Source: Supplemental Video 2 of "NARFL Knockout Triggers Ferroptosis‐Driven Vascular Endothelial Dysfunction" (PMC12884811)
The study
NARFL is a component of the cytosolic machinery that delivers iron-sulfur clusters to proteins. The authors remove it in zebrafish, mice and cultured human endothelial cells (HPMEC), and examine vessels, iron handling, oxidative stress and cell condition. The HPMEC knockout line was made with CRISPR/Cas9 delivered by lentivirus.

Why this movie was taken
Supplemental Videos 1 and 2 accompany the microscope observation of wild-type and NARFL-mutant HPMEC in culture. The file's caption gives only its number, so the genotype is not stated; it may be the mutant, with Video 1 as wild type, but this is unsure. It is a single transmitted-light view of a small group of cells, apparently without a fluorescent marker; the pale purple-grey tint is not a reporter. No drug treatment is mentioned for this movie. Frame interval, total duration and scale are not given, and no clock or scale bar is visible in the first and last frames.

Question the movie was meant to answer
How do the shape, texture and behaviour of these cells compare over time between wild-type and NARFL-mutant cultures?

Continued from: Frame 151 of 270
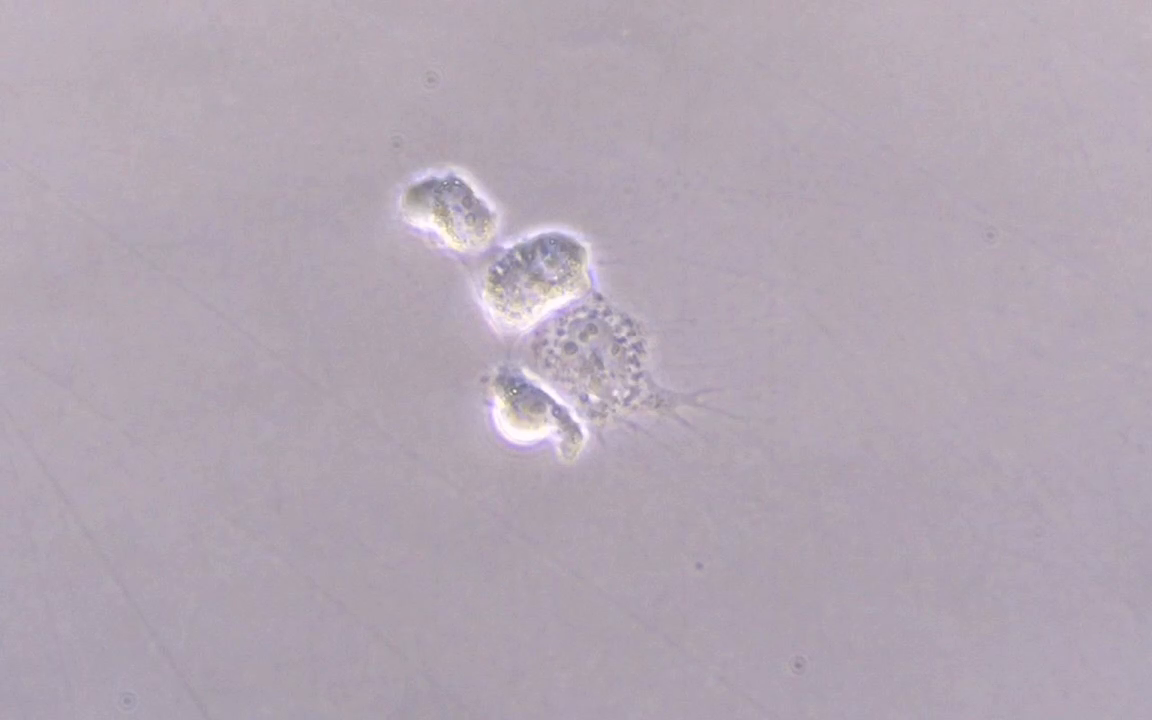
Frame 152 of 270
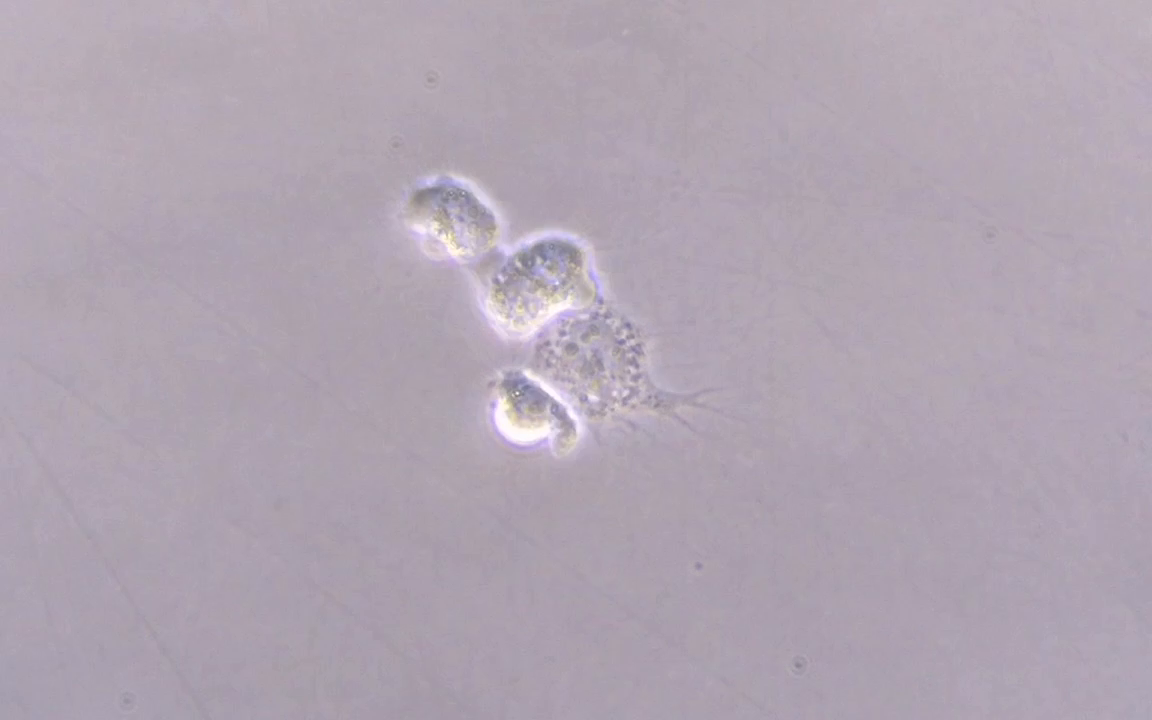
The two upper cells are now blebbing: pressure is probably pushing their membrane outward where it has come loose from the actin cortex. The upper-left cell has a small, clear new bulge on its lower side, and the middle cell pushes a smooth, granule-free lobe out beside the flat cell. The lower cell forms no new bulge: its bright one keeps its size, while its stub shortens and becomes thicker and paler at the tip. Whether that bulge is a bleb or the rounded cell body stays open, because glare hides its contents.

Myosin contraction or water entry through a damaged membrane could supply the pressure. Blebs occur in apoptosis, in necrotic deaths including ferroptosis, and in detaching live cells, so they identify neither mechanism nor genotype.

The flat cell forms no bleb, and its granules largely keep their pattern while the upper cells change. The lower cell's granules keep theirs about as well, so this stillness does not single out the flat cell as inactive or dead, and the elapsed time is unknown.

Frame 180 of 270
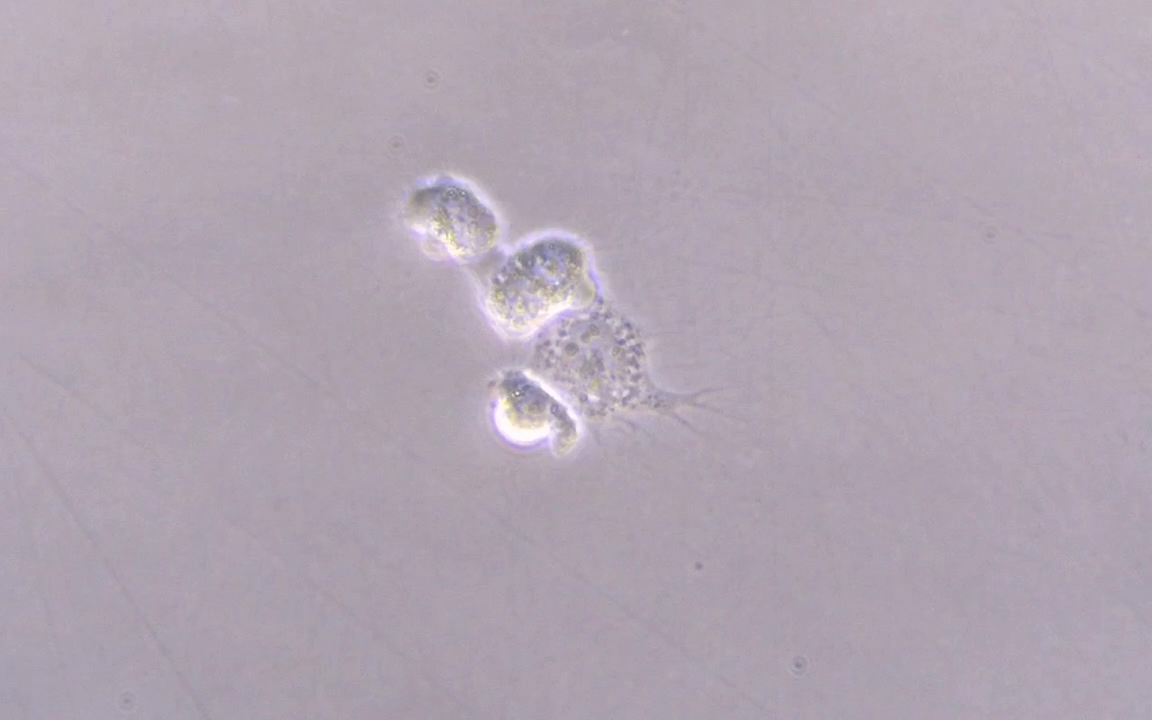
None of the four cells changes over this interval: the clear bulge beneath the upper-left cell neither grows nor retracts, the middle cell's smooth lobe stays pressed toward the flat cell, and the lower cell's bright bulge and stub hold still. Because even individual granules keep their places in every cell, this is most likely a sixth held image. It therefore cannot show whether the blebs are dynamic, as in contracting live or apoptotic cells, or fixed, as expected when a damaged cell swells without recovering.

The bulges on the two upper cells remain distinct and largely free of granules as compression eases, supporting the reading of them as membrane blebs. Strands still join these two cells, and the flat cell keeps its branched tether, so contacts and anchors outlast the rounding. The flat cell's stillness here says nothing about whether it is alive.

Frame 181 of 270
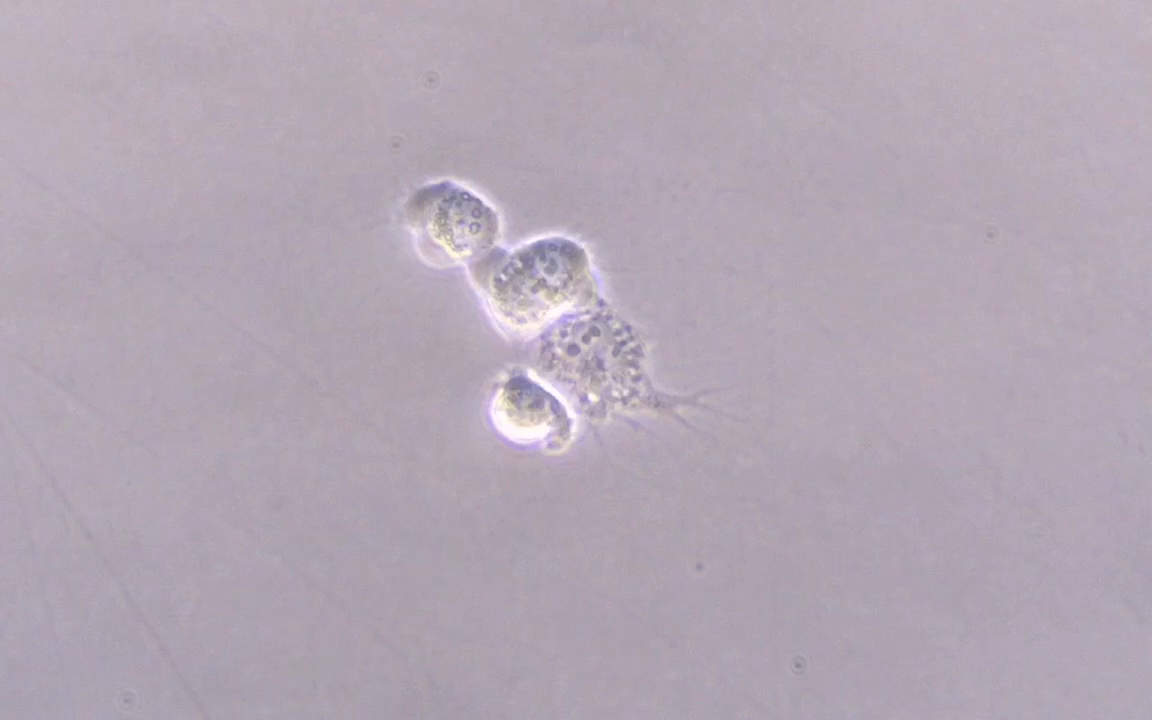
The two upper cells now separate clear, fluid-like cytoplasm from their granules, probably because water is entering or membrane keeps lifting off a weakened cortex. The upper-left cell's small bleb has been replaced by a broad, thin-walled bulge, while its granules gather around a rounded zone. Two larger round bodies in that zone can be followed back to the spread cell, where they were solid and dark, so they are probably nucleoli and the zone the nucleus. Their ring-like look now is more likely a focus effect than new vacuoles. The middle cell's discrete lobe beside the flat cell is no longer distinct, and a smooth, granule-poor shoulder bulges toward the upper-left cell. That lobe may have been drawn back or merged into wider swelling.

An oval zone with a large dark body, probably nucleus and nucleolus, shows in the middle cell. A focus shift may have revealed it, since the flat cell's dark bodies also look sharper without moving. The upper cells' halos hardly change, so both remain thick.

The lower cell's stub curls and ends in a small clear bleb. Enlarging blebs would fit lytic injury, but a bleb could also retract and reform unseen between images, and neither membrane rupture nor ferroptosis is shown.

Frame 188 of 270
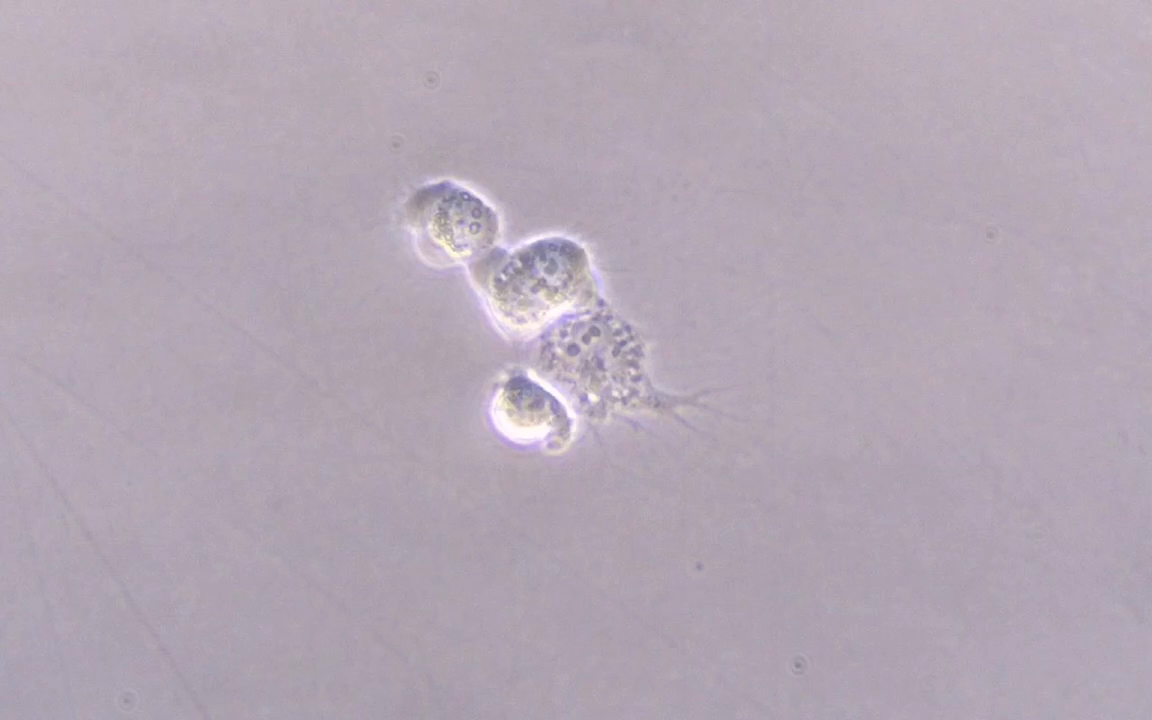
None of the four cells changes here: the thin-walled bulge beneath the upper-left cell neither grows nor bursts, the middle cell's smooth shoulder holds its outline, and the lower cell's curled stub keeps its small terminal bleb. Even the two probable nucleoli and single granules stay in place, so this is most likely a seventh held image, and the stillness cannot show whether swelling has stopped or the cells have died.

The upper-left cell's bulge is therefore known from only two distinct images, and the middle cell's lobe did not persist as a separate structure. Lytic swelling and blebs that cycle in living or apoptotic cells with a contractile cortex both remain possible. Further enlargement, with loss of halo and granules, would strengthen the first; withdrawal of the bulge into a still bright, rounded cell would argue for a working cortex.

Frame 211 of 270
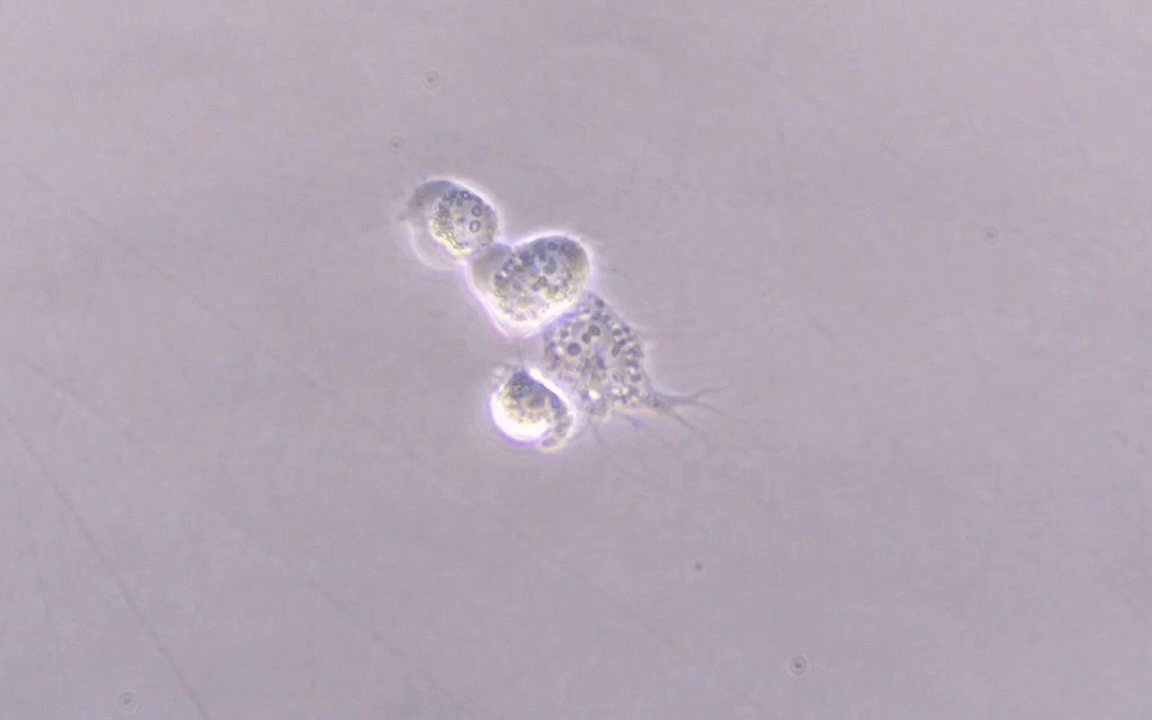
The two upper cells are still becoming rounder and smoother while their contents barely move, which fits passive swelling under a weakened cortex better than active contraction. In this new image the middle cell loses the angular corner and thin skirt along its outer side, and its clear shoulder broadens toward the upper-left cell. That cell's outline also smooths, and its pale bulge persists, perhaps slightly larger, around the same granules and probable nucleoli.

The withdrawal expected of a working cortex is therefore not seen, so lytic injury gains some weight. Neither cell bursts or clearly loses contents, however, and a bulge could still have cycled unseen.

The lower cell keeps its bright halo, but its curled stub thickens and presses closer to the body. The flat cell's dark bodies and branched tether hold their pattern, so its residual anchorage is stable here. Overall the change is the smallest between distinct images so far. Because the elapsed time is unknown, that need not mean the cells have slowed.

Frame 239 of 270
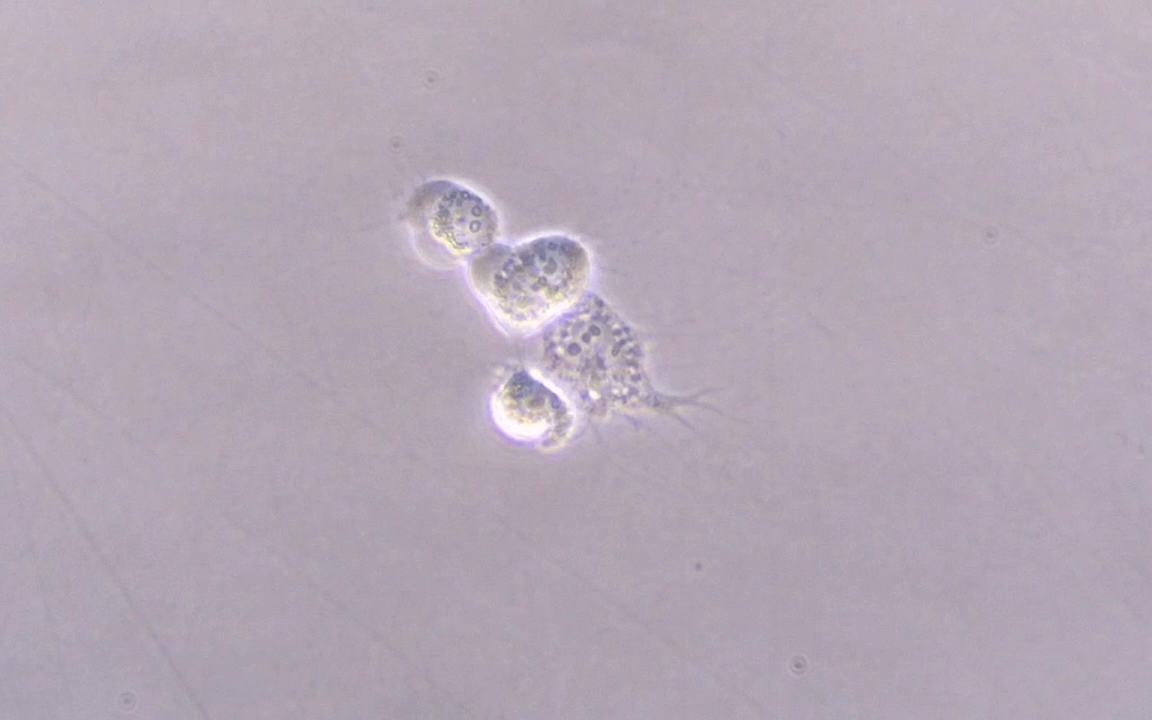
None of the four cells changes here: the upper-left cell's thin-walled bulge, the middle cell's clear shoulder and the lower cell's curled stub all hold their outlines, and single granules and the upper-left cell's probable nucleoli stay in place even in the cells that kept changing between earlier distinct images. This is most likely an eighth held image, so it cannot show whether swelling has stopped.

The image does still bear on cell integrity at this moment. The upper cells' bulges have continuous edges and their granules remain inside, so neither shows open rupture, although small membrane pores would be invisible without a permeability dye. The flat cell keeps its branched tether and fine retraction fibres, so its residual attachment has outlasted its neighbours' rounding. The next distinct image must show whether the bulges grow, burst or withdraw.

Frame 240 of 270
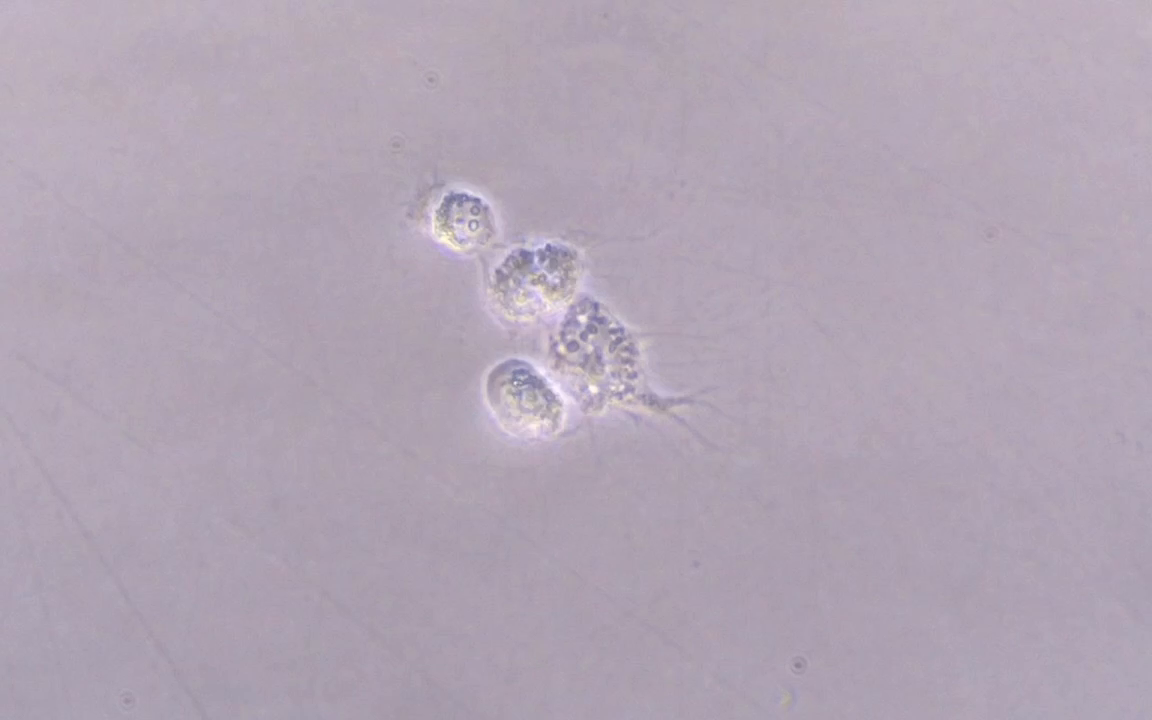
The middle cell has probably ruptured and lost soluble cytoplasm, and the upper-left cell may have done so too. Their clear bulges and smooth outlines are gone and the area of bright halo around each has fallen by about 40%, leaving compact granular remnants, with a faint margin around the middle one. The flat cell's contrast does not fall, so focus or lighting alone does not explain this. The upper-left cell's two probable nucleoli keep nearly the same places, as expected if fluid escapes around a settled nucleus and its granules. That cell still has a bright rim, so some thickness remains and shrinkage by bleb withdrawal is possible there; around the dimmer middle cell it is less likely.

The lower cell may be at an earlier stage. Its curled stub has merged into a smooth oval, its intense glare is nearly gone, and a clear cap separates from its granules, much as the upper cells looked before they collapsed. The middle cell now somewhat resembles the flat cell, which could mean that the flat cell lysed much earlier. The flat cell narrows slightly, its tether still in place.

Staggered swelling then collapse fits lytic death. In other cells swelling precedes membrane rupture in ferroptosis and also in other necroses, including after apoptosis [PMC10657445]. Without a permeability or lipid-oxidation probe, the movie identifies none of these.

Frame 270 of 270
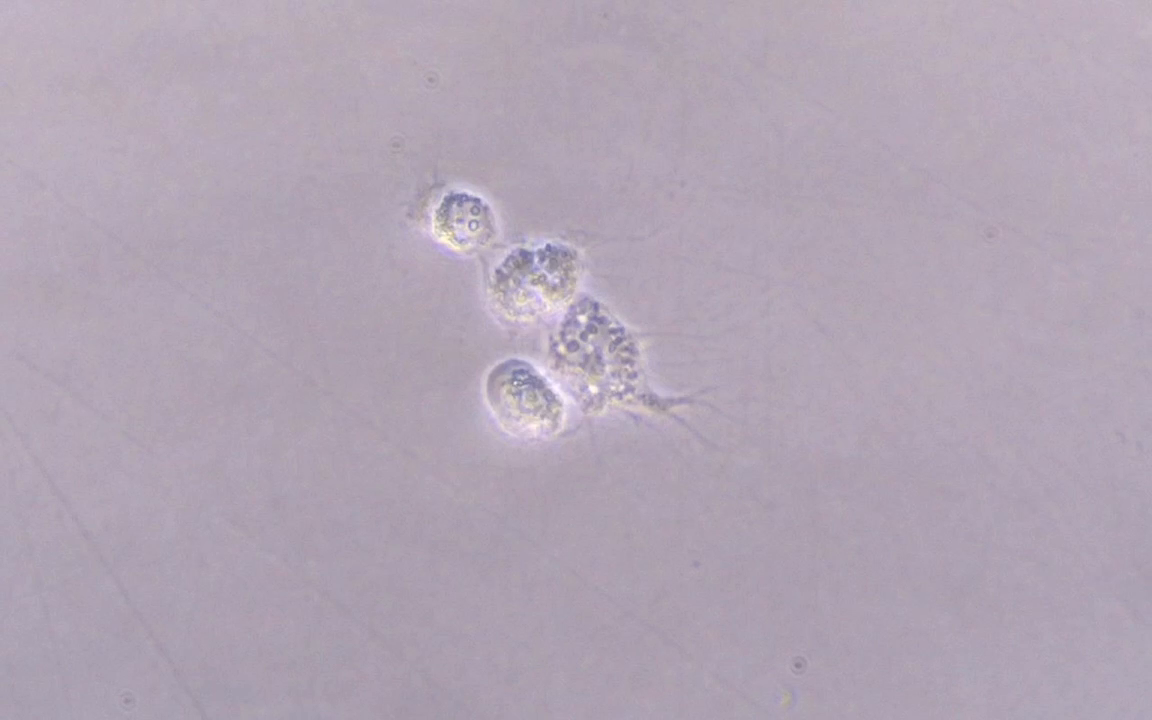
None of the four cells changes before the movie ends: the lower cell's clear cap neither grows nor bursts, and the upper-left cell's probable nucleoli and single granules stay in place. This is most likely a ninth held image, so it cannot confirm that the upper cells are dead, and the lower cell's fate goes unseen.

As compression eases, the upper-left cell keeps a distinct bright rim around its compact core, while the middle cell is dimmer, with a faint pale margin around its granules. The middle cell remains the better candidate for lysis. Long, fine fibres lie beyond the middle and flat cells, marking where both were once attached.

Across the distinct images, spread cells retract, round up, bleb and swell, and at least one probably collapses; none re-spreads, and retraction fibres persist. This favours progressive injury over clean detachment. Linking it to NARFL loss or ferroptosis would require the genotype, a wild-type comparison, and permeability and lipid-oxidation probes.

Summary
Endothelial cells stay flat while actomyosin tension is balanced by adhesions to the substrate and to neighbours. NARFL helps supply iron-sulfur clusters to cytosolic and nuclear proteins, and its loss can in principle disturb iron control and promote membrane oxidation. The movie holds nine still images in turn, each for about 30 frames, so only frame numbers can serve as times and no motion rate can be read.

At frame 1, four cells are attached, three thick-bodied with thin margins and one widely spread. By frame 31 all have retracted their margins, the flat cell most and the upper-left cell least. At frame 62 the middle cell is tall and two-lobed, and the flat cell is low and granular with retraction fibres. By frame 122 the middle cell has lost its waist and the lower cell most of its tail. Clear blebs appear on the two upper cells at frame 152, and the upper-left cell bears a much larger one by frame 181. At frame 240 the upper cells' bulges are gone and their halos much reduced, probably through lysis in the middle cell and less certainly in the upper-left one, while the lower cell forms a smooth oval with a clear cap. No cell re-spreads.

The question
The movie answers the question partly: it describes one culture. Its cells change from spread and smooth-edged (frame 1) to retracted (frames 31 and 62), rounded and coarsely granular (frame 122), blebbing or swollen (frames 152 to 211), then compact or dimmed (frames 240 to 270). This fits progressive injury, probably ending in death for at least one cell.

Supplemental Video 1, also nine held images, shows a different island whose genotype is likewise unstated. Its cells also pull in margins by the second image, and one small cell shrinks to a granular remnant. Most of the others keep thin sheets for several images, then end rounded with vacuole-like bodies, without a comparable collapse to small remnants. Retraction and rounding are thus shared, so culture or imaging stress may contribute, whereas strong blebbing and collapse stand out here. That would fit a damaging mutation if Video 1 is the wild type, but one small island each, unknown intervals and unstated genotypes prevent attribution to NARFL loss. Without membrane-permeability or lipid-oxidation probes, ferroptosis cannot be separated from other deaths.

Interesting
1. The cells change at different times. The flat cell is granular by frame 62 without any visible bleb, whereas the upper cells bleb from frame 152. It may have lysed early, or simply be thin: it still shrinks by frame 122 and keeps its probable nucleoli throughout (low confidence). Time-stamped imaging with a permeability dye and a lipid-oxidation probe, with and without ferrostatin-1 or a caspase inhibitor, would test timing and death type.

2. Retraction fibres persist to frame 270, as does the flat cell's branched tether, which hardly changes after frame 122. Contraction may therefore overcome adhesions unevenly while some anchors survive (fairly confident about persistence, less about cause). Paxillin and F-actin reporters, with ROCK or myosin inhibition, would test whether contractility drives retraction.

3. The upper-left cell's two large round bodies, probably nucleoli, can be followed from frame 1 to frame 270 and end about a third closer together. The nucleus may have condensed as the cell rounded, or merely tilted (moderate confidence in identity, low in cause). A DNA label and a nucleolar marker, imaged in depth, would separate the two.

4. The middle cell's two lobes at frame 62 merge by frame 122, and the flat cell at frame 1 may have several nuclei or a lobed one. Failed division is conceivable, since iron-sulfur enzymes replicate DNA, but nucleolus-like bodies persist in the lobes, and uneven rounding is more likely (low confidence). Live imaging of labelled histone and membrane, with counts of multinucleate cells in both genotypes, would test it.

